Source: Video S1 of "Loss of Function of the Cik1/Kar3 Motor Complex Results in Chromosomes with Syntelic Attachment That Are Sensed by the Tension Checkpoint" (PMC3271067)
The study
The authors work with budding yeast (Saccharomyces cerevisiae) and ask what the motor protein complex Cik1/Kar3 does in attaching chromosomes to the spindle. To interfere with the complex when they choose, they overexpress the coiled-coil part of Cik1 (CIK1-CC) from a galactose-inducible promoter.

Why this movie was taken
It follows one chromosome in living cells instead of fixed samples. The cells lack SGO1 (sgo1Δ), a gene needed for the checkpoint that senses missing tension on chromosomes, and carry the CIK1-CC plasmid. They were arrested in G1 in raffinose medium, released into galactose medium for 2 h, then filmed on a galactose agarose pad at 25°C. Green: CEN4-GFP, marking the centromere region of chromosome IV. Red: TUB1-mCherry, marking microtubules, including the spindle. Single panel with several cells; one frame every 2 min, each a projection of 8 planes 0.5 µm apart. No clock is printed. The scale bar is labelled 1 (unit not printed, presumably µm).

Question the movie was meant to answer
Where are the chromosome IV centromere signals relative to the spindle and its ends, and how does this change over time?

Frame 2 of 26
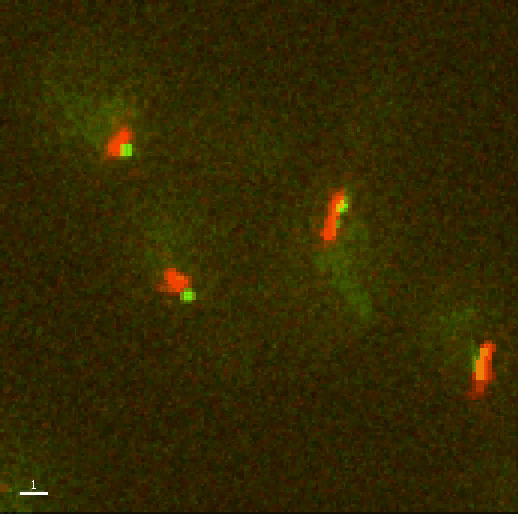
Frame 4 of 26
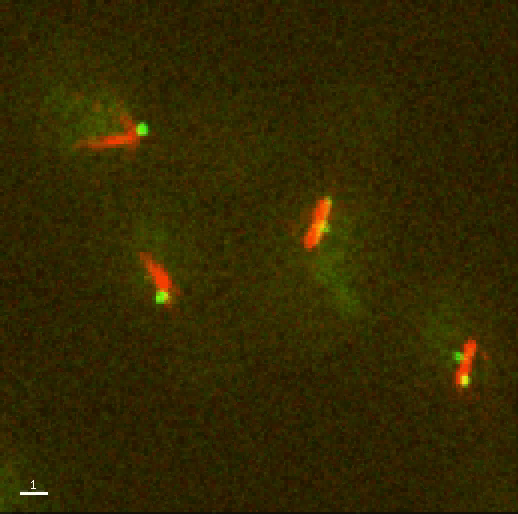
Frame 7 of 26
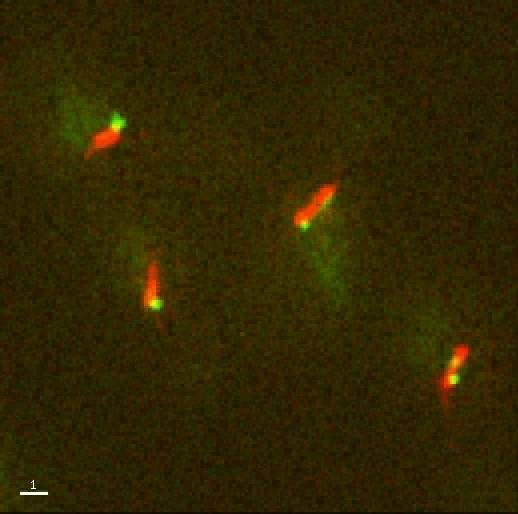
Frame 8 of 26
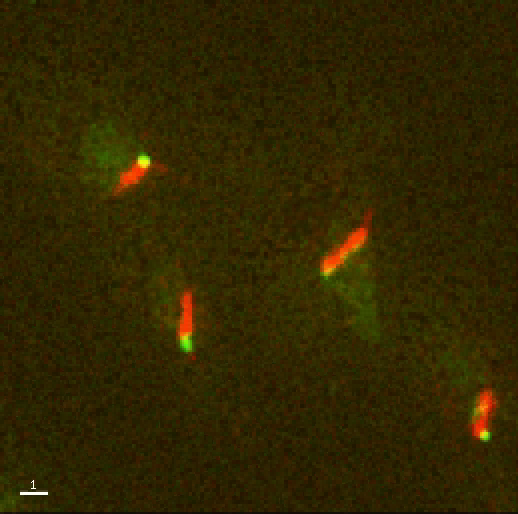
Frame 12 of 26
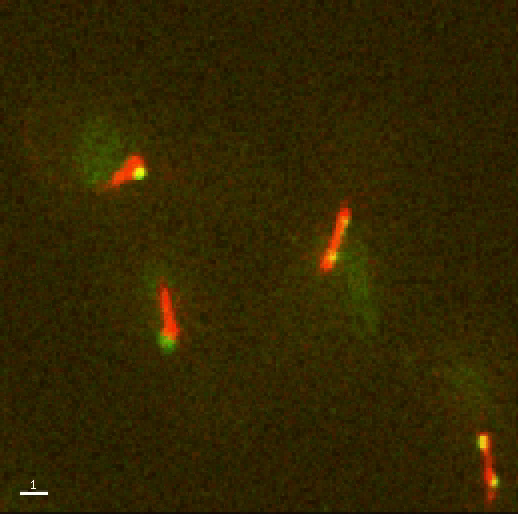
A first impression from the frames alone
One-ended CEN4 often lies beyond or beside the broad Tub1 end, not inside it, and in the upper-left cell it swings around that end. Seen: in the middle-left cell (clearest in frames 2 to 5, 10 and 11) CEN4 sits outside or beside the broad end. In the upper-left cell it is above the end in frames 7 to 10, to its outer side in frames 13 to 15, below in frames 16 and 19, and above again in frame 20, while the taper keeps roughly one direction. Bi-oriented CEN4 in the right-hand cells lies inside the spindle ends. Known: a budding yeast pole is embedded in the nuclear envelope, so its kinetochore microtubules point into the nucleus, as the spindle does. Inference: a centromere on the far side of the pole is hard to fit with a wedge that is simply a bipolar spindle. The taper may be largely cytoplasmic, the poles may be side by side and facing sideways, or the centromere may be loosely tethered, laterally attached or detached. These differ from end-on same-pole attachment, which the notes favour. Label distance from the centromere, tilt and channel offset could contribute.

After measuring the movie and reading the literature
Centromere wobbles beside one spindle end
In two yeast cells a marked centromere sits beside one spindle end, swinging from side to side in one cell and lying slightly past the end in the other; the sideways wobble is no larger than in two neighbouring cells that separate this chromosome normally, but the 'past the end' position is more frequent in that one cell.

The test that would decide this, 3D position against a marked pole, cannot be run: the movie is a projection of four cells without a pole or envelope marker, and there is no control movie.

What is seen is narrower than the claim. In the middle-left cell, before anaphase, CEN4 averages level with the broad Tub1 end and is more than 0.1 µm past it in 5 of 13 frames (2 to 8 of 12 depending on threshold). In the upper-left cell it is mainly beside the end, past it by more than 0.1 µm in 3 of 26. That cell's swing is clear: one side in frames 6-11, the other in 12-19, back in 20-21, over again in 22-24, while the taper angle barely changes (sd 7.5 against 78 degrees). One fixed channel offset does not produce this.

The movie's own controls are the two right-hand cells. Before anaphase their bi-oriented CEN4 is never past the end (0 of 15), but there each is pulled inward by its sister. In anaphase, near their poles, they wobble sideways as much as the upper-left CEN4 (sd 0.22-0.26 against 0.24-0.26 µm) and are outside the tubulin mask by more than 0.1 µm in 18 of 32 measurements (seen). So the swing alone does not point to detachment or to a special attachment. Published wild-type anaphase centromere-pole distances average 362 nm, the same scale.

One measurement goes against a fully ordinary reading. The middle-left CEN4 is past the end more often than anaphase controls: 6 of 12 frames before and 9 of 12 during anaphase, against 4 of 32 at a 50% threshold; the gap narrows at 25%. It is one cell, mostly below spot width. Still, it persists when the spindle is plainly long and CEN4 travels with that end, so lying past the end does not show that the wedge was not a bipolar spindle.

For the upper-left cell, unseparated poles with cytoplasmic microtubules remain possible: it never elongates, and frames 3-4 show two arms from one focus.

The paper prints the middle-left cell as Fig 4B, where the offset is visible, and scores one-ended CEN4 in Fig 3A; it does not measure signed position or show the swing. PMC4086815 measured distances without direction. What is left is a small descriptive addition. My inference is a tensionless centromere wobbling near one pole, seen in projection; cause, attachment type and any link to Cik1/Kar3 are untested.

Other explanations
The probabilities overlap where rivals can coexist.
1. Taper largely cytoplasmic, poles unseparated. UL about 30%: frames 3-4 show two arms from one focus, broad end stays broad (0.15-0.22 vs 0.08-0.14 µm), no elongation in 50 min, dot-like spindles reported by the paper. Against: faint microtubules leave the broad end on the outer side in frames 8, 16, 23. ML about 10%: its wedge opens into a long spindle within two frames, although a bright arm, possibly cytoplasmic, swings at its far part.
2. Lateral or loose attachment, about 15%. ML's excess past the end and reduced Ask1-centromere binding in cik1 mutants are compatible; UL's sideways spread being the same as bi-oriented controls is against an unusually loose tie.
3. Detached centromere, about 4%: stays close and ML co-segregates.
4. Fixed channel offset: not the main cause. A time lag between channels is not excluded; wedge steps are 0.05-0.29 µm per 2 min. An offset could still contribute to ML, whose vector is consistently downward before anaphase (-0.33, sd 0.14 µm) but near zero on average after it.
5. Tilt in an 8-plane projection plus clipping: contributes, especially frames 1-2.

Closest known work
Nearest for the cells: PMC3271067 (opened): one-ended CEN4 reported and shown in Fig 4B; signed position and swing not measured. Nearest for the measurement: PMC4086815 (opened): wild-type and chl4/ctf19 centromere-to-pole 3D distances, late anaphase 362 vs 459 nm, G1 730 nm; same scale, but fixed cells, distance without direction, no Cik1/Kar3 defect. PMC10281266 (opened): Cik1 depletion gives short metaphase spindles (1.4 vs 2.9 µm), breakage and altered cytoplasmic microtubules; no centromere-past-pole result in passages read. PMC3983083 (opened): astral microtubules pivot about the pole. PMC9316075 (opened by keyword): cin8 mutants, unseparated poles and inferred syntely. PMC5605499, PMC2954359: abstract openings only. Left as new: only a live time course of direction in one cell, and one cell (ML) with frequent past-the-end position.

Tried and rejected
Fixed channel misregistration as main cause (mean vectors differ between cells). Repeated frames (none). Green haze as nuclear marker: not used, because in the upper-right cell it stays beside the mother half through anaphase; its identity is unknown. Fixed threshold for faint anaphase ends failed (NaN); replaced by local half-maximum and then four fractions: at 25% ML anaphase averages -0.35 µm (probably taking in the astral microtubules), at 65% +0.24, so its size is threshold-dependent. First reader's claim that bi-oriented CEN4 lies inside the ends: holds before anaphase (0/15 past), rejected for anaphase. My own first claim that the controls match both left-hand cells: narrowed to the sideways wobble, because ML exceeds them in axial position.

